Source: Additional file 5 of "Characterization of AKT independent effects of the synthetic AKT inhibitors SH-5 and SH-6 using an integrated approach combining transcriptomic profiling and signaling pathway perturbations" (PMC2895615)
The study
The authors treat human colorectal cancer cell lines (SW480, HT29, HCT116) with SH-5 and SH-6, synthetic phosphatidylinositol phosphate analogues designed to block the kinase AKT. They examine signalling, gene expression, cell shape, growth and cell division, largely in medium with 10% fetal calf serum.

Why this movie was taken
It follows living SW480 cells treated with SH-6 (listed at 10 µM) through time; it is one of three SH-6 movies, and a separate movie shows cells given only the solvent DMSO. Single bright-field view, no fluorescent marker, so no colour reports a molecule. Recording began 24 h after the compound was added, and the clips come from 24 to 48 h of treatment; the exact start of this clip is not given. One picture was taken every 30 s and played at 25 pictures per second; the file has 703 frames but only about 352 distinct ones, so the time per file frame is uncertain. No clock or scale bar is visible in the first and last frames.

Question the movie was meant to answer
How do SH-6-treated SW480 cells behave over time, in particular if and when they divide, and what is the outcome?

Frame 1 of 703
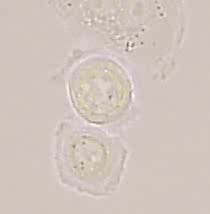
These are SW480 colorectal cancer cells, epithelial cells that grow attached to a substrate, spread on adhesions and actin-rich lamellae. In such cells, PI3K makes PIP3 at the plasma membrane, and AKT docks there through its PH domain, is activated, and supports survival, growth and cell-cycle progression. SH-6 is a lipid analogue meant to block AKT activation. After at least 24 h of exposure, the movie asks whether these cells still enter mitosis, whether they complete it, and what becomes of the products.

Three cells are in different states. The lowest is flat and attached, with a thin, ruffled lamella around a thicker, granular centre, as expected of an interphase cell. The large cell at the top, only partly in view, is also widely spread and carries many refractile granules or vesicles, whose identity is unknown without a marker. The middle cell has rounded up: its edge is smooth and strongly refractile, and thin material left around it suggests it has pulled in from a wider footprint. Its granular cytoplasm surrounds a clearer centre, but I cannot resolve condensed chromosomes or a metaphase plate. It is probably in or entering mitosis; loosened adhesion or early death could also round it, and only later frames can decide.

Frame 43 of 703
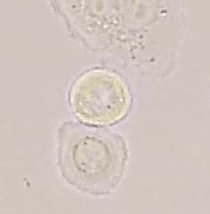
The middle cell finishes rounding up, which strengthens the case for mitosis. It goes from slightly irregular to nearly spherical with a smaller footprint, the thin material around it mostly disappears, and its rim turns more refractile, as expected of a thicker cell standing higher off the substrate. In other animal cells, CDK1-driven loss of adhesions, RhoA-myosin tension in the cortex and osmotic pressure produce this shape and make room for a spindle. Rounding is not perfectly even: midway, a broad, shallow shoulder of cytoplasm swells on one flank and is drawn back within probably four to seven minutes, as if the cortex tightens there later than elsewhere. No small blebs multiply and nothing fragments, which argues against apoptosis so far. The clear centre persists with greyish patches around it, possibly condensed chromosomes, but I see no definite plate, anaphase or furrow. SH-6 has therefore not prevented this cell from rounding; whether it can divide is still open.

The lower neighbour stays spread and keeps remodelling its ruffled margin. Its centre now shows a distinct round border, probably the nuclear envelope, consistent with interphase. The large cell also stays attached, and its lamella shifts.

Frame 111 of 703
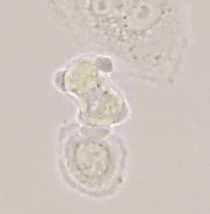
The rounded cell leaves its spherical state abruptly and now appears to be attempting cytokinesis. It holds a smooth sphere for most of the interval, then elongates and narrows at the waist within what is probably a few minutes, leaving two granular lobes joined by a broad, clearer bridge. In other animal cells, the spindle midzone activates RhoA at the equator, where an actomyosin ring pulls in the membrane. Earlier mitosis is now the best reading, although I still cannot see separated chromosomes.

Pale, granule-free blebs bulge from the ends of both lobes, one reaching the lower neighbour. Pressure from contraction probably pushes cytoplasm through weak polar cortex, as normal dividing cells also do. These are large, however, so abnormal cortical control or early apoptosis remains possible; retraction of the blebs and a deepening furrow would favour division. SH-6 has not blocked the start of cleavage here, but separation is incomplete.

Both neighbours remain spread.

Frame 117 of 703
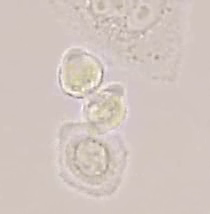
The dividing cell drives its furrow almost to closure, probably within one to three minutes. The broad bridge between the lobes shrinks to a narrow neck, leaving two rounded daughters of roughly similar size, as expected if an actomyosin ring constricts at the equator. Abscission is not shown: in other animal cells, a thin midbody bridge can persist long after the furrow closes.

The blebs prove transient. Those on the upper lobe withdraw while a new one swells at its far end; the lower lobe largely retracts the bleb over its neighbour and pushes out another beside the furrow. Such turnover suggests that cortex rebuilds under the detached membrane and pulls it back while pressure escapes elsewhere. With deepening cleavage, this makes early apoptosis less likely, though blebbing beside the furrow may reflect an unstable cortex. SH-6 has not prevented furrow ingression here; chromosome segregation remains unresolved.

Both neighbours stay attached and spread; the lower one's margin becomes more angular.

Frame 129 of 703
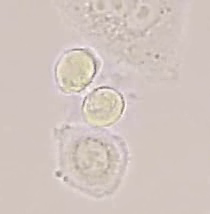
The dividing cell has finished visible furrow ingression, and its two daughters settle into separate, nearly equal spheres within probably three to six minutes. Only a narrow, pale gap or neck remains between them, so a thin midbody bridge could still connect them and abscission is not established.

Blebbing declines as the cleft closes. The lower daughter absorbs its bulge beside the furrow, draws back from its neighbour and becomes smooth. The upper daughter pushes out and quickly withdraws a small bleb, then forms another pale bulge toward the large cell. Its cortex is probably regaining even tension as ring contraction ends, with weak spots persisting. This weakens the apoptosis reading further. SH-6 has not stopped this cell from cleaving, but neither daughter has respread, and I cannot resolve reforming nuclei or confirm equal chromosome segregation.

The lower neighbour stays spread but develops small dark knobs at its margin, possibly local ruffles or retracting edge.

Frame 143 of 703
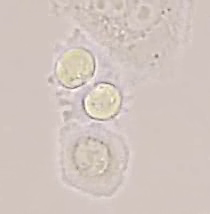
The daughters appear to be starting to respread while their bodies are still round. A thin, pale sheet with dark, knobby edges emerges around them, mainly on the side away from their cleft and above the upper daughter, within probably three to seven minutes. In other cells, falling CDK1 activity at mitotic exit lets adhesions re-form while Rac and Arp2/3 drive actin-rich lamellae outward; the dark knobs are probably ruffles where the sheet folds up. The sheet lies close to both neighbours, so part of it could be theirs.

The upper daughter withdraws its bleb toward the large cell, then inflates and quickly retracts another beside the cleft. Both daughters end smooth, so blebbing is giving way to protrusion, which favours live daughters over apoptosis. A pale neck region persists; abscission and chromosome segregation remain unresolved.

The lower neighbour's marginal knobs vanish and reappear elsewhere, which supports ruffling over edge retraction.

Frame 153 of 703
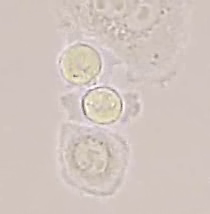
The daughters continue to respread, and blebbing has given way to flat protrusion. Over probably three to five minutes, the lower daughter keeps a concave, dark-tipped sheet on one flank and extends a new ruffled lamella on the other. Protrusion on both sides of its body makes it more likely that this material belongs to the daughter rather than to a neighbour. The upper daughter loses the knobs on its outer side but keeps a thin sheet toward the large cell, so its early protrusions are being tested and some withdrawn, probably according to where adhesions hold. Its rim also becomes less refractile than its sister's, perhaps because it is starting to flatten first.

The cleft stays narrow, with pale material and a small dark spot. This could be a midbody, but a ruffle is equally possible, so abscission and chromosome segregation remain unresolved.

The lower neighbour's marginal knobs again come and go, and the large cell's lamella edge becomes more ruffled. SH-6 has not abolished protrusion in any of these cells.

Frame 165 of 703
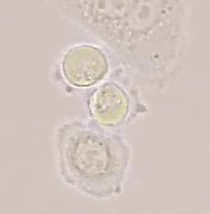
The daughters keep probing for attachment without yet flattening. Over probably three to six minutes, the lower daughter withdraws the concave sheet on one flank while ruffles on the opposite flank repeatedly swell, fold, vanish and reappear, ending as a dark, pointed tip. Its body shifts slightly toward that flank, so protrusion may be becoming biased to one side, with adhesions there starting to carry traction. Its body also lengthens slightly and its rim softens, perhaps early flattening. The upper daughter puts out short-lived knobs on its outer side but stays round with a stronger rim, so its fainter rim earlier was not lasting flattening; focus may contribute.

The sisters stay close together, and abscission remains unresolved.

The thin sheet between the upper daughter and the large cell keeps changing shape, but which of the two owns it cannot be told. The large cell's clear, rounded areas with dark bodies resemble two nuclei with nucleoli; if so, an earlier division may have failed, but this movie does not show its origin.

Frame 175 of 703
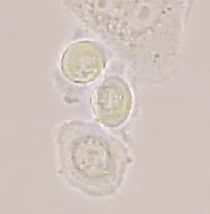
The two daughters are now respreading at different rates, with the lower one ahead. Over probably two to five minutes, its body widens and lengthens into an oval and its interior becomes easier to see, as expected if it is lowering onto the substrate. This supports the early flattening suggested before. A clear, granule-free bulge on its inner flank swells, then narrows as granular cytoplasm fills the space, probably a shallow bleb being reabsorbed, so cortical settling and spreading overlap. The dark ruffle on its outer flank lengthens, disappears, returns and fades again; that protrusion has not become a stable leading edge.

The upper daughter stays spherical, but its outer lamella advances from knobs near the body to a sheet with a ruffle farther out. Protrusion can therefore precede body flattening, probably while adhesions mature. Rounded outlines inside the lower daughter may be a re-forming nucleus, but I cannot confirm this. Abscission remains unresolved.

Both neighbours remain spread, and the lower one's ruffles keep turning over.

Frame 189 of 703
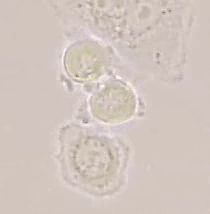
The daughters are still respreading, and the upper one now begins to flatten its body, mainly on the side facing its sister and the large cell. Over probably three to seven minutes, that side loses its sharp refractile rim, is briefly drawn to a point, then grades into a thin sheet with dark ruffles; the opposite side stays steep and round. New adhesions there are probably bearing traction, while ruffles elsewhere around the cell swell and vanish.

The lower daughter loses its oval shape and widens across its former long axis as it draws back from the lower neighbour. The earlier oval was therefore not a stable spreading axis. Dark-tipped lamellae now extend from both flanks, so opposing traction may be widening it, though relaxing cortical tension could contribute.

A small bright spot and dark knobs persist in the cleft; they could be midbody material, trapped membrane or ruffles, so abscission stays unresolved. Neither daughter resumes conspicuous blebbing, and both neighbours remain attached, with active margins.

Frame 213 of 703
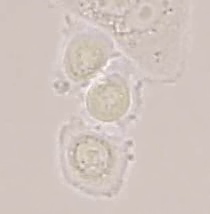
The upper daughter now flattens around its whole perimeter and overtakes its sister, so the lower daughter's earlier lead did not last. Over probably 6 to 12 minutes, its remaining steep, refractile side softens, its body turns from a sphere into a blunt polygon, and a thin lamella surrounds most of it. Adhesions probably now form on several sides and pull the cell down as cortical tension falls.

The lower daughter bulges briefly on its outer flank, then draws its body toward the cleft and extends a thin sheet between its sister and the large cell. Its other margins stay refractile, so it is only partly flattened. A bright, uneven border now separates the sisters and probably marks abutting membranes; it hides any midbody, leaving abscission unresolved.

The upper daughter's lamella meets the large cell along a nearly straight boundary, suggesting contact limits further advance. Ruffles remain short-lived, including a ring-like fold at its outer corner and knobs on the lower neighbour. Both daughters still look viable.

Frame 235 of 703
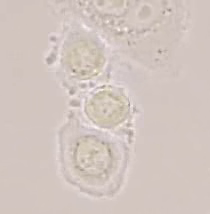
The sisters draw apart as their bodies move in opposite directions, over probably 5 to 11 minutes. The bright border between them opens into a cleft bridged by thin, ruffled sheet, supporting the idea that it marked abutting membranes. A short, dark strand now crosses the cleft; it could be a midbody bridge or a fold, so abscission stays unresolved.

The upper daughter keeps flattening: its thick centre shrinks within a widening lamella, and dark ruffles move around its outer margin. The lower daughter instead rounds up again and shifts toward the lower neighbour, then a clearer zone opens beneath its cleft-facing edge, perhaps a shallow bleb or cytoplasm starting to thin. Its spreading is therefore reversible, probably because adhesions are still weak against cortical tension. A dark spot persists in its centre, possibly a nucleolus in a re-forming nucleus.

The large cell loses its sharp, ruffled corner, while the lower neighbour stays spread with a smoother margin. Neither daughter shows fragmentation or collapse.

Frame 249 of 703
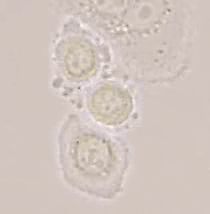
The upper daughter keeps spreading, probably over three to seven minutes, and its protrusion is now all around the cell instead of biased to one side. A clear, pointed tongue pushes toward the cleft and is gone within a minute or two, a large curled ruffle rises and folds on the outer flank, and the cell ends with a lamella and dark ruffles on nearly every side. Its thick centre narrows, and an oval outline enclosing darker bodies becomes clearer, probably a re-forming nucleus with nucleoli.

The lower daughter stays rounded. A clear bulge beside the lower neighbour fills with granular cytoplasm, then another opens and shrinks on the cleft side, so the earlier clear zone was more likely a shallow bleb than thinning cytoplasm. Its rim softens slightly, and dark internal spots persist.

The strand across the cleft disappears early, so it was probably a fold, though a severed bridge is possible; abscission remains unresolved.

The large cell advances a lamella with a ruffled edge into free space, showing that SH-6 has not abolished protrusion there.

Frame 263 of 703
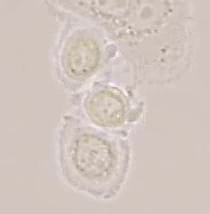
The upper daughter keeps cycling between ruffling and smooth spreading, probably over three to seven minutes, and ends the interval in a calm phase. Knobs and folds still come and go around its outer margin for most of that time; only in the last minute or two do they thin out, leaving a smooth, flat lamella along its outer flank and toward the large cell, around a compact oval centre. Ruffles tend to form where a protruding edge fails to hold and folds back, so new adhesions may now be holding the sheet, but so short a pause cannot show lasting anchorage. One rounded fold still rises and changes shape on the side facing the large cell. Two dark granules sharpen at the pole of the centre nearest the cleft; they could be vesicles or lipid droplets.

The lower daughter remains thick and round, but its protrusion increases: small ruffles come and go around it, then a larger grey fold swells on its outer flank while a clear, bright-edged rim opens toward the cleft. The fold is probably a ruffle, though a bleb is possible. The sisters still differ in adhesion, and abscission remains unresolved.

The large cell's ruffled edge flattens into a faint lamella, and the lower neighbour rounds off its angular corner.

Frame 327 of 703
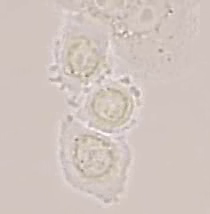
Both daughters keep returning to a flat, interphase-like state, and the lower one now joins in, over probably 16 to 32 minutes. Its large outer fold is gone early, so that was a transient protrusion, and ruffles then ring most of the cell. The body loses its refractile rim and thins, until a round, dark-bordered outline enclosing small dark bodies stands out, probably a re-formed nucleus with nucleoli. The upper daughter shows a similar oval outline, its dark granules lying along the border like perinuclear vesicles. One apparent nucleus per daughter suggests that each received chromosomes, though equal segregation is unproven and nuclear re-formation says nothing about whether the last bridge has been cut.

The upper daughter's ruffles return at its outer corner and cleft side, so its smooth phase was a pause and its edge is still cycling. Its border with the large cell becomes a straight, bright line, and another forms between the lower daughter and lower neighbour; these are probably cell contacts, though junctions cannot be identified. Abscission remains unresolved.

The lower neighbour's far margin grows more pointed while staying attached.

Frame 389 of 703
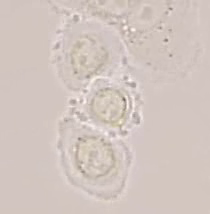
The upper daughter pulls ahead again, spreading into a broad, thin cell while its sister lags, over probably 15 to 31 minutes. Its ruffled outer corner smooths early, and its lamella pushes toward the large cell, turning their straight border into a diagonal and then outward-curving line. Contact therefore did not stop its advance, as I suggested earlier; the large cell's thin margin either yields or is overlapped, which bright-field cannot distinguish. Knobs return on the outer flank, so that edge still cycles between protrusion and withdrawal.

The lower daughter keeps a compact, round body ringed by ruffles that constantly change shape, probably protruding faster than adhesions stabilise. Dark granules collect along the outer side of its probable nucleus and persist, perhaps vesicles being gathered there. A curved, bright border now separates the sisters, but abscission remains unresolved.

The lower neighbour rounds off its pointed margin, and its bright border with the lower daughter breaks into ruffles, so that contact was not stable. Both daughters remain intact and motile under SH-6.

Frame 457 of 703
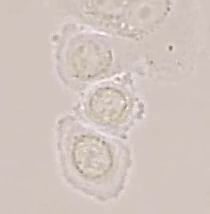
The daughters keep spreading and settle into close contact with each other and their neighbours, over probably 17 to 34 minutes. The upper daughter's lamella pushes farther toward the large cell; their curved border straightens into a diagonal, then fades as the thin sheets meet or overlap. Its outer-flank knobs persist for much of the interval before part of that edge smooths, so firmer adhesion is possible but, given earlier reversals, unproven.

The lower daughter still lags, its ring of ruffles turning over without advancing far, but its footprint becomes angular, with drawn-out corners suggesting traction at local adhesions. The dark granules stay along the outer side of its probable nucleus, so they look like a lasting cluster there; their dimming in the last picture is too brief to count as dispersal. Its border with its sister straightens into a bright line and stays strong to the end of the interval, so two separate margins still meet there. The border with the lower neighbour re-forms early and persists, so that contact was only temporarily disrupted. Abscission remains unresolved.

In the large cell's lamella, scattered dark granules draw together, leaving one prominent spot, probably vesicles clustering or fusing. The lower neighbour changes little. No cell shows signs of death or another division.

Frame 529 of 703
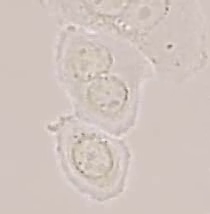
The two daughters appear to merge again into one binucleate cell, so cytokinesis has probably failed late, well after the furrow had closed. The bright border between them is still strong early in the interval, then vanishes within probably three to five minutes, about 1.5 to 3 h after furrow closure. At the same time the lower daughter loses its ring of ruffles and flattens, and the notch at the former cleft smooths out. The two probable nuclei then move together until they touch inside one continuous outline. No border has returned 14 to 28 minutes later, while the border with the lower neighbour keeps its full contrast, which argues against a focus change or a general loss of visible contacts.

The likeliest cause is that the last link between the sisters was never resolved and the membrane between them drew back, letting the cytoplasms rejoin. An uncut bridge could have reopened; in human hepatocytes that become binucleate, the furrow closes normally, the membrane then loses its anchorage to the midbody, and it regresses half an hour to 2.5 h later [PMC11090133]. Fusion of fully separate daughters is less likely, and tightly overlapping sheets could still hide a membrane. The large cell's two apparent nuclei could have a similar origin, but one event does not show that SH-6 is responsible.

The lower neighbour extends a ruffled projection from one corner.

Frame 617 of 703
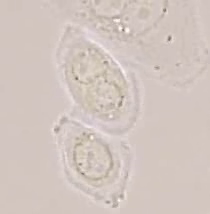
The merged cell now behaves as one unit, which strengthens the reading that cytokinesis failed late and left a binucleate cell. Over probably 22 to 44 minutes no border returns between the sisters. Both probable nuclei stay side by side, each with its own outline, so they have not fused, while granular cytoplasm comes to enclose them in a single smooth oval.

The cell first withdraws its pointed lamella beside the large cell, then its thick body draws together late, gaining a steep, refractile edge on that side while a thin sheet remains elsewhere. Actomyosin tension is probably now acting across one shared cortex. The nuclear outlines fade as the body thickens, probably because more cytoplasm overlies them; nothing shows a new mitosis or death. A hidden membrane is now less likely, but not excluded.

The lower neighbour keeps its ruffled corner and adds ruffles at the opposite end, becoming more bipolar. The large cell stays spread.

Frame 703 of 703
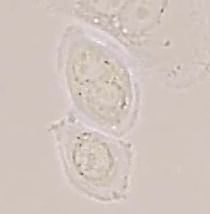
The merged cell remains one binucleate cell to the end of the movie, so the best-supported outcome is mitotic entry, near-complete furrowing, respreading and then late failure of cytokinesis. Over probably 21 to 43 minutes no border forms between the sisters, and the two probable nuclei stay pressed together without fusing inside one granular oval. Their outlines sharpen, then fade again, so they vary with cell thickness or focus and are not being lost. Dark granules line the nuclear borders, and one appears along the flank beside the lower nucleus, consistent with vesicles moving through shared cytoplasm.

The steep edge facing the large cell softens, returns, then gives way to a broader pale sheet, so the earlier contraction was reversible. The lower neighbour's corner ruffles keep cycling, and the large cell stays spread.

No cell dies or re-enters mitosis. A hidden membrane cannot be fully excluded. In the study's control movie, both divisions leave sisters that are still visibly separate nearly four hours later, so rejoining is not what the filmed control cells do. That fits an effect of SH-6, but a few filmed divisions cannot prove it or give its frequency.

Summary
SW480 cells grow attached, and to divide they must round up, segregate chromosomes, close an actomyosin furrow, respread and cut the last bridge. Total duration is about 3 h if each distinct picture is 30 s, or 6 h if each file frame is; ranges below cover both. Under SH-6, the middle cell was already rounded at the start and became nearly spherical by frame 43 (11–21 min). It began to elongate near frame 103, furrowed by frame 111 (28–55 min), blebbing at its poles, and formed two nearly equal daughters by frame 129 (32–64 min). Blebbing gave way to ruffled lamellae by frame 143 (36–71 min), and both daughters showed one probable nucleus each by frame 327 (82–163 min). They spread unevenly, with reversals. The border between them was strong until about frame 463 and gone by about frame 473 (116–236 min). They then stayed one smooth, apparently binucleate cell to the end, so late cytokinesis failure is the best explanation. Both neighbours stayed attached, and no cell visibly died.

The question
The movie answers partly. One of three visible SH-6-treated cells divides: frames 1–43 show rounding, frames 111–129 furrowing, and frames 143–457 respreading as two bodies. The outcome is probably reversal. By frame 473 the border is lost while the border with the lower neighbour persists, and frames 529 to 703 show two probable nuclei within one outline. SH-6 therefore did not prevent mitotic entry, furrow ingression or protrusion in this cell. The neighbours did not divide while filmed. The study's other movies support the reading: in each of its two other SH-6 movies, two sisters also come apart and later rejoin into one body, whereas in the control movie the sisters of both divisions are still visibly separate nearly 4 h after their furrows close. This fits a failure of abscission under SH-6. Unlabelled bright-field cannot show chromosome segregation, abscission itself, AKT activity or a hidden membrane between tightly apposed sisters, and three SH-6 divisions against two control divisions, probably chosen as examples, give no frequency.

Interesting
1. The daughters merged about 90–175 min after the furrow closed, after respreading. An uncut bridge may have reopened, or the membrane may have lost its hold on the midbody and drawn back, as in human hepatocytes that become binucleate half an hour to 2.5 h after furrowing [PMC11090133]; fusion of separate cells is less likely. I am fairly confident of the merger, less so of the mechanism. A membrane marker, labelled tubulin and midbody proteins, and photoactivated cytoplasmic GFP in one sister would show whether the bridge persisted and when cytoplasm mixed.

2. The large cell has at least two apparent nuclei, prominent at frames 143 and 327. It could be a product of an earlier failed division, under SH-6 or before it; SW480 cultures may also contain such cells untreated. I am moderately sure of the nuclei, unsure of the origin. Counting nuclei and DNA content with and without SH-6, plus filming from compound addition, would test this.

3. The sisters spread unevenly: the lower led, then rounded again and lagged. Adhesions may have been slow to stabilise against cortical tension. In the control movie one sister of the first division also flattens within minutes while the other stays round for more than an hour, and control margins are ruffled too, so asymmetry and ruffling alone are not signs of SH-6. I am confident of the asymmetry only. Labelled paxillin and actin, with traction measurements in SH-6 and DMSO, would test whether SH-6 changes its extent.

